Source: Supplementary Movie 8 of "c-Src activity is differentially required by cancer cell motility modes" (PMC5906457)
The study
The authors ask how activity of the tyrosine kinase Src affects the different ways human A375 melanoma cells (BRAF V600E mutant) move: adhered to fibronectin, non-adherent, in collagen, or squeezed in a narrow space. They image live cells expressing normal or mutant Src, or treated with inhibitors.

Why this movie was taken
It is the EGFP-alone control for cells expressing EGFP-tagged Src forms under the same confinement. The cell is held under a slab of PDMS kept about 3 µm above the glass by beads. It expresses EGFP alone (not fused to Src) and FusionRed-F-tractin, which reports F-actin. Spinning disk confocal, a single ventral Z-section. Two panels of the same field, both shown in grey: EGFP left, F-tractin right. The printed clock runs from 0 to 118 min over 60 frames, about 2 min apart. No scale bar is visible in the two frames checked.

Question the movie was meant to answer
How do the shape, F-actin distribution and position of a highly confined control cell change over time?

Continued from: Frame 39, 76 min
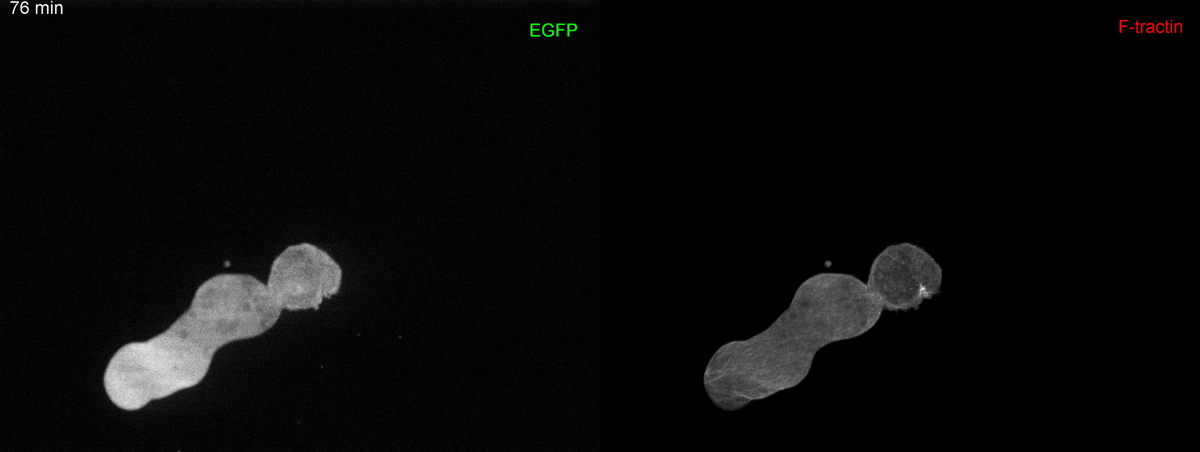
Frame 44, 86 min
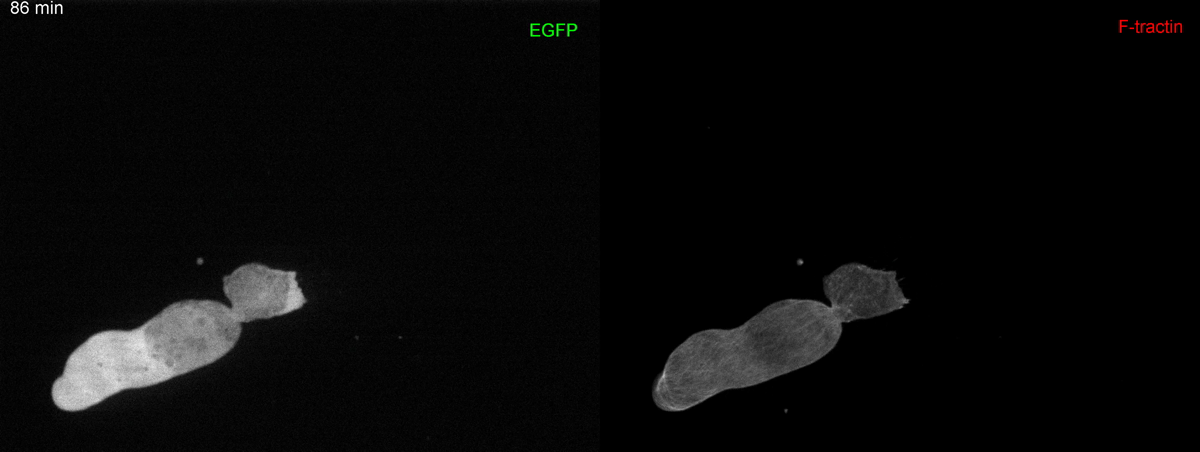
The cell is now migrating: lobe tip, neck and body all advance in the same direction, and the body moves by more than half its width, fastest after 82 min. Faint specks near the vacated site stay almost fixed meanwhile, so stage drift is unlikely. The shed fragment now wanders independently and no longer serves as a reference.

The lobe survives with a tight neck, behaving much like a leader bleb. Its actin-dim tip keeps budding beyond F-tractin arcs, while longitudinal strands run toward the neck, probably aligned by rearward cortical flow that the sampling cannot resolve.

Inside the lobe, the EGFP-poorer domain with dark patches is sharply bounded from bright frontal cytosol by 80 min, and F-tractin is dimmest over its front part. A nucleus with EGFP-poor nucleoli would do this by excluding both cytosol and actin; a smaller, darker zone between it and the neck may hold organelles. Packed organelles throughout remain possible.

The body loses its bright actin spot, becomes spiky, then deforms with an EGFP-rich rear wedge by 86 min, consistent with being dragged while still contracting.

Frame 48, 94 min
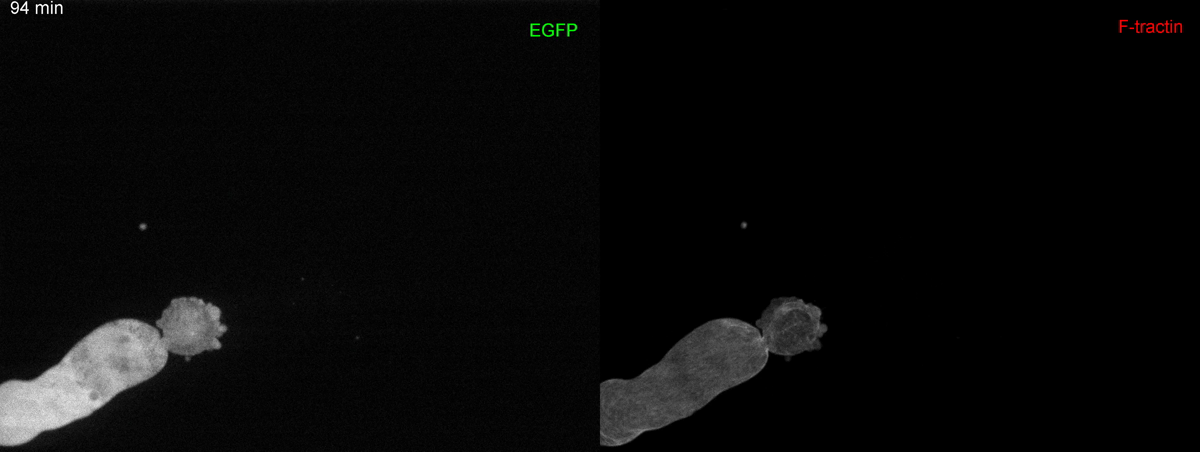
The cell continues to migrate as a leader bleb towing its body, with lobe, neck and body moving as a unit. The body covers more than its own width in eight minutes, faster after 90 min, while a fixed speck stays put, so stage drift is unlikely. The tip's side-bud at 88 min broadens, and by 92 min the front has turned to a new heading beyond an F-tractin arc, so breaching the tip cortex probably also steers the cell. By 94 min the front leaves the field.

At the rear, the EGFP-rich wedge becomes a short bleb and a pointed, F-tractin-containing tail at 88-90 min. The tail is gone by 92 min, just as the body speeds up, so it may have been a residual attachment that released. The body rounds and fills its rear margin with small blebs, consistent with continued contraction and pressure there.

The neck stays narrow and actin-rich. The EGFP-poor domain travels in the lobe's rear; its patches rearrange and its front border blurs, leaving nucleus versus packed organelles unresolved.

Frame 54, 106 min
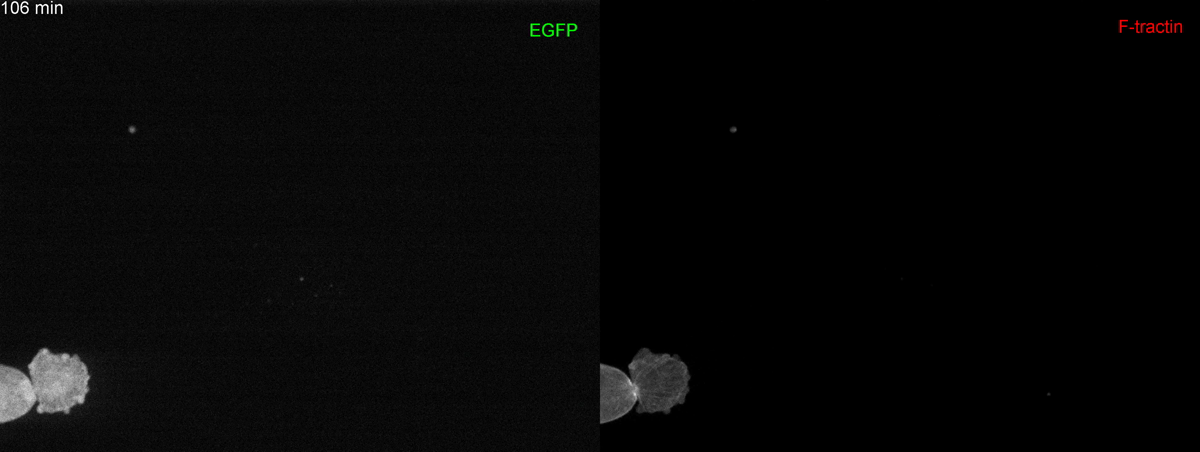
The cell keeps migrating as one unit, its body towed behind the lobe for about two body widths in 12 minutes. It moves fastest early, at about 0.4 body widths every two minutes until 100 min, and has slowed by roughly 40% by 104 min, while fixed specks stay put. The front is outside the field, so the shrinking visible lobe reflects exit rather than retraction, and tip budding can no longer be followed.

The neck stays narrow with bright F-tractin spots, and fine filaments in the body appear to converge on it. This fits actin delivered by rearward cortical flow and gathered by contraction, though neither is resolved. The body changes outline and its rear rim stays crowded with small, changing blebs, so its cortex is probably still contracting under pressure.

Around 98-100 min, the EGFP-poorer domain in the lobe shows a smooth, rounded border around dark patches, distinct from a darker zone between it and the neck. This favours a nucleus with nucleoli over packed organelles and agrees with its apparent entry at 72 min; without a nuclear marker it remains unproven.

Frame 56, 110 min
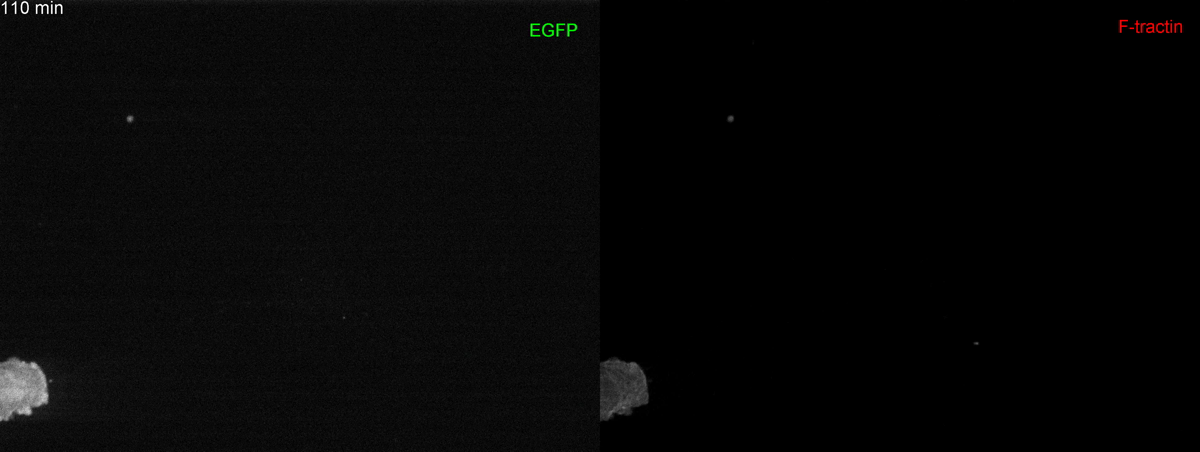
The cell keeps towing its body behind the lobe at a sustained pace: the rear advances roughly two-thirds of a body width in four minutes, similar over both two-minute steps and close to its recent speed. At 108 min the neck is still narrow, with F-tractin filaments in the body fanning toward it, as expected if contraction there transmits the pull. By 110 min lobe and neck have left the field, so whether that organisation persists can no longer be seen.

The towed body's cortex stays active. At 108 min one flank's small blebs give way to a broad, angular bulge filled with EGFP beyond an actin arc, probably membrane lifted from older cortex. By 110 min that flank is knobbly again, suggesting the bulge was retracted or subdivided. A tiny EGFP-positive speck keeps close behind the rear as it advances, perhaps a tethered fragment, though passing debris is possible.

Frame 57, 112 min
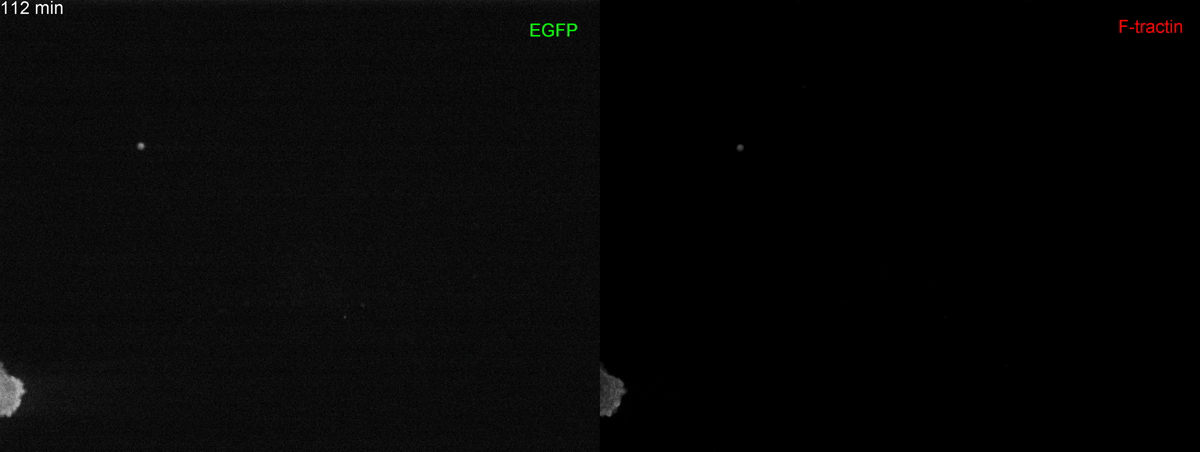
The cell keeps towing its body out of view without slowing: the rear margin advances by a little over a third of a body width in two minutes, about the same pace as over the previous four. This suggests the pull from the hidden lobe and neck still acts, though neither can be seen.

The trailing cortex is still remodelling. The broad, fairly smooth rear edge has become narrower and knobbly, with a sloping shoulder on one flank and a small nub at its rearmost point, probably from continued small-scale blebbing and contraction. F-tractin shows no strong accumulation at this visible rear.

The EGFP-positive speck is no longer separate from the cell. It was not left behind as fixed debris would be, so it may have rejoined the rear, perhaps as the nub, or left the focal plane. No F-tractin-containing tail or fibres trail the cell, which fits weakly adhesive movement. The path is not perfectly clean, however: faint EGFP specks and a weak haze mark the place where the body rested, so some contact with the confining surfaces probably left material behind.

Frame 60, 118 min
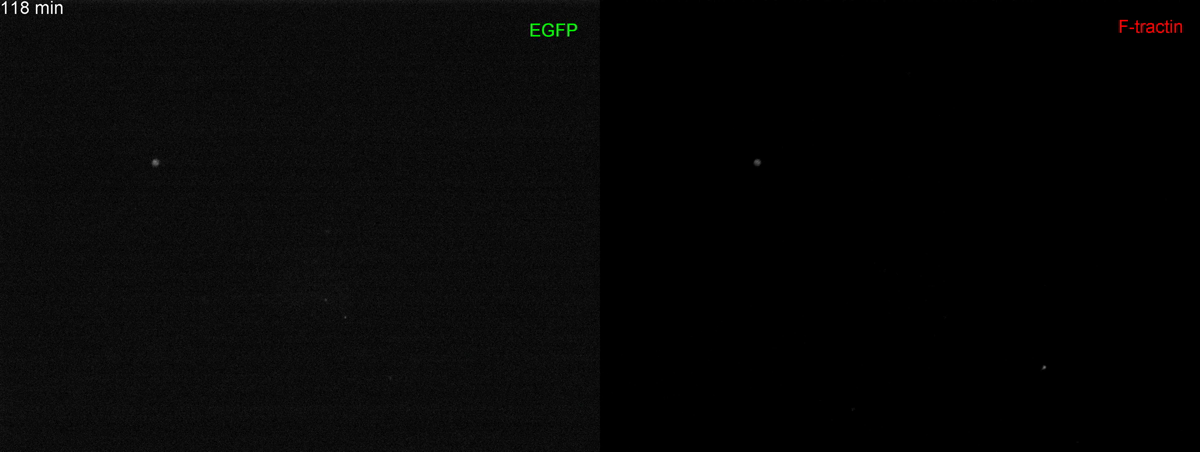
The cell finishes its exit, still moving rear-last behind the hidden lobe. By 114 min only a tiny tip of its trailing margin remains in view, positive for both EGFP and F-tractin, so the rear has advanced at roughly its recent pace. It is gone by 116 min and has not returned by 118 min. Migration therefore persisted until the rear left view, but what the lobe and neck are doing now is unknown.

The cell leaves no continuous tail or fibres, but it does leave faint traces. EGFP specks, some with weak F-tractin, and an EGFP haze mark the body's last resting place, and a sparse line of fainter EGFP specks leads from it along the early path. None was visible at the tested sites early in the movie. They may be membrane or adhesive residue, consistent with weak rather than absent adhesion. The larger fragment that came free at about 30-32 min is still present and wandering.

Over the whole movie, this control cell spent about 70 minutes exchanging short-lived blebs without migrating, then moved off once one large lobe persisted behind an actin-rich neck. This suggests that polarised bleb stability, rather than blebbing itself, accompanies productive movement; rearward cortical flow remains inferred, and one control cell cannot show Src's role.

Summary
Actomyosin contraction probably pressurises this single flattened A375 cell. Cytoplasm then escapes where membrane detaches or cortex breaks. EGFP fills each new bleb before F-tractin marks its reassembling cortex, and retracting blebs become F-tractin-rich. Total projected area stays within about 3% of its mean until 92 min, so at fixed height the cell redistributes a constant volume between outlets. From 0 to about 70 min it exchanges outflow among competing blebs. The original lobe yields to another arm by 16 min, younger arms dominate by 32-36 min, and outflow switches flank at 42-46 min. One arm lasts about 20 minutes, yet the cell does not migrate. A small fragment with EGFP and F-tractin comes free at about 30-32 min.

By 72 min one lobe is larger than the remaining body, and probably holds the nucleus; rear blebs contract into an actin-bright cluster. A tight neck forms by 74 min. The tip keeps growing past actin arcs, probably by repeated breaching of new cortex. The whole cell migrates from about 76-86 min, towing its body, and the body moves at about 0.4 of its width every two minutes at 92-100 min. The front leaves view at 94 min and the rear at 114-116 min. Rearward cortical flow, likely behind the towing, was not resolved.

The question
This control cell changes from a body with several transient blebs to a large lobe joined to a small body by a narrow neck. F-actin is low at growing tips, forms arcs behind them, concentrates in retracting blebs and gathers at the neck. Between about 26 and 66 min the body shifts by about 0.6 of its width, but two loose specks drift the same way by most of that distance, so most of the shift is probably drift of the field or medium. True displacement starts at about 76 min and persists until exit, while specks at the vacated site stay almost fixed.

The movie answers the question clearly for shape and position until exit (0, 32, 52, 72, 86, 94 and 106 min). It answers partly for F-actin, because one ventral section every two minutes misses flow and dorsal cortex, mean F-tractin signal falls by about a third by 90 min (probably bleaching), and the front is lost after 94 min. One cell cannot represent all controls.

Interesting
First, the nucleus probably enters the leader-like lobe at 70-72 min, before sustained migration. The body loses about half its area, while a rounded EGFP-poor domain with nucleolus-like patches appears in the lobe and travels there until exit. In earlier work, A375 leader blebs generally excluded the nucleus [PMC4522647]. Moderate confidence; packed organelles remain possible. A live nuclear dye would decide, and blocking nuclear passage would test whether it matters.

Second, bleb competition may end when one outlet wins and rear contraction feeds it (68-74 min). The timing is clear, but cause is uncertain. In another cell of this study (Supplementary Movie 11), myosin light chain concentrates at the neck of a similar lobe, so contraction there is plausible. Myosin II imaging every few seconds, with local ablation or optogenetic contraction at the rear, could test it.

Third, the cell leaves faint residue where it rested. Late frames show EGFP specks, some with weak F-tractin, and an EGFP haze at the body's last resting site, plus a sparse line of specks along the early path; none was visible at these sites early on. That something remains is fairly secure; whether it is adhesive residue, membrane or settled debris is not. A membrane marker and cell-free fields would distinguish these; integrin imaging could test for adhesion remnants.

